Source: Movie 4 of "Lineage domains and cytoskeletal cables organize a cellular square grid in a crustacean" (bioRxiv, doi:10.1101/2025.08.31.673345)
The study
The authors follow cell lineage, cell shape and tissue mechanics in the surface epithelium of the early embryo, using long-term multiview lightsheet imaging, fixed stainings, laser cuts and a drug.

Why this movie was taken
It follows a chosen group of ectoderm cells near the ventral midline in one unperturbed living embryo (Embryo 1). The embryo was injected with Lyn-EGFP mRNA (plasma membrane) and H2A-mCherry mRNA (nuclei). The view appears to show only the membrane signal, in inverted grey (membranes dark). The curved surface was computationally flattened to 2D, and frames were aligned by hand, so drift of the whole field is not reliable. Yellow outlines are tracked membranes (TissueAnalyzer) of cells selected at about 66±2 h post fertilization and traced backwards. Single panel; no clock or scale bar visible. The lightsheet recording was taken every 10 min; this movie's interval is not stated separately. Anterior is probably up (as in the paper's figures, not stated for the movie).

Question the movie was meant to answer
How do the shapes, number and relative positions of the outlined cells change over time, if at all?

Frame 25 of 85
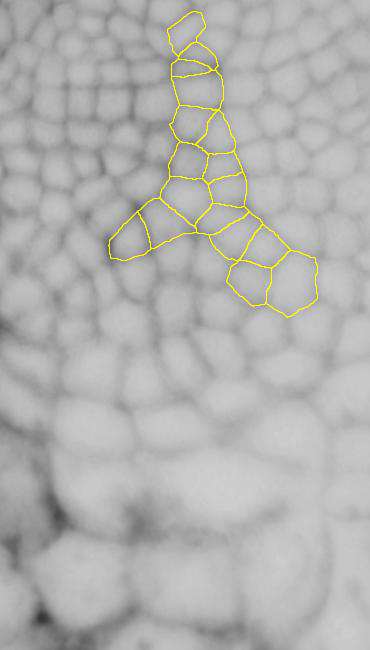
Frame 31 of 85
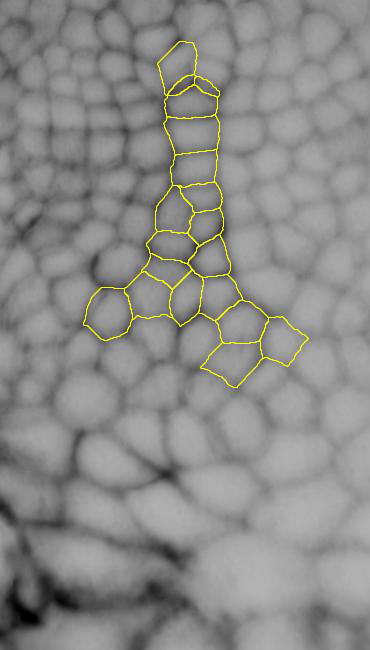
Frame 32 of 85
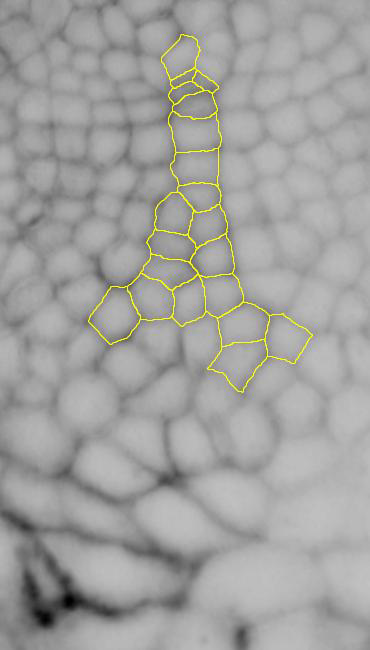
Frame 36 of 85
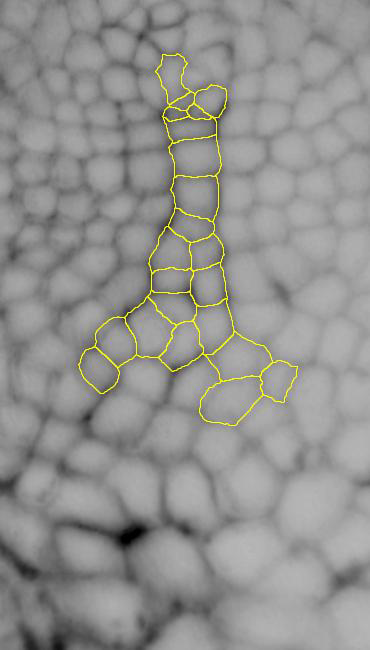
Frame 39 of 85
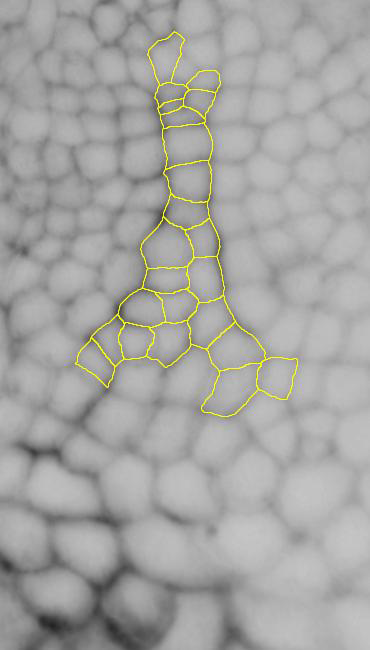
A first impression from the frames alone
The single file starts part-way along the group and grows in both directions, leaving an unsorted 2x2 block at the front. Seen: the first stable full-width cells lie behind the front end. Most later steps are added behind them, but the seventh full-width cell (around frames 59-63) joins ahead of the established ones. The four most anterior cells are still paired at frame 85. Background knowledge describes ordering from anterior to posterior, so a simple wave from the front does not fit this group. Inference: the earliest rungs may act as a nucleus or template, or the front pairs may belong to a different region, such as a head boundary, with different rules.

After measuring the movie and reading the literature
Midline cell column grows both forward and backward
In this one crustacean embryo the single row of midline cells starts next to an early boundary between cell lineages, then adds two cells forward and four backward while the foremost four cells are still not lined up; the source paper already reports the start point, the two directions and the slower forward growth.

What could not be tested comes first: no other movie shows an independent embryo with a scorable midline, nothing here tests a template role of the first cells, and tracking ends before the fate of the front block is known.

The first reader saw that the single-file column does not begin at the front of the outlined group, grows both ways, and leaves an unsorted block of four cells ahead. All three hold in this embryo, and the source paper already reports them in substance.

I called a cell 'in file' when removing it splits the outlined group in two. P1 passes at frame 1 with three cells ahead of it. P2, directly behind, passes early but intermittently and is unbroken from frame 26. A1, in FRONT of P1, becomes full-width at frames 25-26 and divides at 32. P3, P4 and P5 join behind at about 32, 45 and 53. A2 joins in front at 61. So 2 of 6 later additions are forward and 4 backward; changing the contact threshold moves entries by a few frames at most, apart from P2. The reader missed the first forward step. A2 is probably A1's sister, by hand tracing and Fig. 4b'.

The front block is real but rearranging: in the last frames one of its rear cells almost fills the width. The paper's drawing of Embryo 1 at 70 hpf has three aligned anterior cells and still five unaligned ones, so the zone seems to supply cells and be refilled; that is inference.

The paper states that midline intercalation 'started at the IL ... and progressed both anteriorly and posteriorly', with the anterior lagging, and plots both counts in five embryos. Movie 3, with lineage colours, places the first aligned cells just behind the boundary.

Of the reader's inferences, the exclusion of a front-to-back wave is supported. A template is untested: an early cut in the initiation line does not stop the midline, and later cable cuts and Rockout fit tension equally well. A head boundary is partly right: the paper equates the initiation line with the naupliar/post-naupliar boundary, and Orchestia lacks an unpaired midline in front of it. Yet A1 and A2 lie in front of it and aligned, so different rules are not required.

One mismatch remains: the P3 times in Fig. 4b'' differ by about 2 h from my P3. It does not change the order.

Conclusion: correct observation, already reported.

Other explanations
1. Simple front-to-back wave. Against: A1 and A2 enter in front of P1, which was first (2 of 6 additions). Probability 0.01.
2. The front block follows head (naupliar) rules and never aligns. For: the paper equates the IL with the naupliar/post-naupliar boundary; in Orchestia the posterior naupliar region has no unpaired midline but a V of about 10-15 small median cells (PMC1702535); 5 front cells are still unaligned at 70 hpf. Against: A1 and A2 also lie in front of the boundary and aligned; a third anterior cell is aligned by 70 hpf; the paper says the same behaviours extend the midline both ways. Probability that a lasting remnant stays at the very front: 0.15. Needs later tracking; cannot be run here.
3. The first rungs are a template for the rest. Needs ablation of P1 alone at the 1-cell stage; not available. A single IL cut at 38 hpf did not stop midline formation (n = 5), but it precedes P1. Cuts of midline cables with 3-6 aligned cells disturb square packing, and Rockout lowers midline number; both fit cable tension as well as a template. Probability 0.25.
4. Artefact of tracing or of choosing cells backwards from 66 hpf. Selection biases which cells are followed, not their order. Probability 0.02.

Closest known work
Source preprint 10.1101/2025.08.31.673345, opened: appears to be the same embryo and gives the same result, counted in 5 embryos. Left as new: only the frame of entry of each cell and the state of the front four cells in frames 61-85.
PMC1702535 (Orchestia cavimana mandibular segment), opened at passages: an unpaired midline column is typical of the post-naupliar region and absent in the posterior naupliar region, where median cells form a V. Same: contrast across the same boundary. Differs: another amphipod; order of entry not followed.
PMC5929908 (Parhyale lightsheet, MaMuT), opened at passages: grid columns numbered from midline column 0 and rows added posteriorly; midline formation not described in the passages read.
PMC3572164: search hit only, not opened.

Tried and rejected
'Free edge on both sides' scored too many cells and was replaced by the disconnection test, then checked at four contact thresholds. Finer re-segmentation was needed to follow the tiny A1 sister. Movies 1 and 2 could not be scored; Movie 3 agrees but is not an independent embryo. Fitting Fig. 4b'' times to the movie works for the A1 division and fails by about 2 h for P3. Five literature searches gave no other paper on the order in which midline cells align.

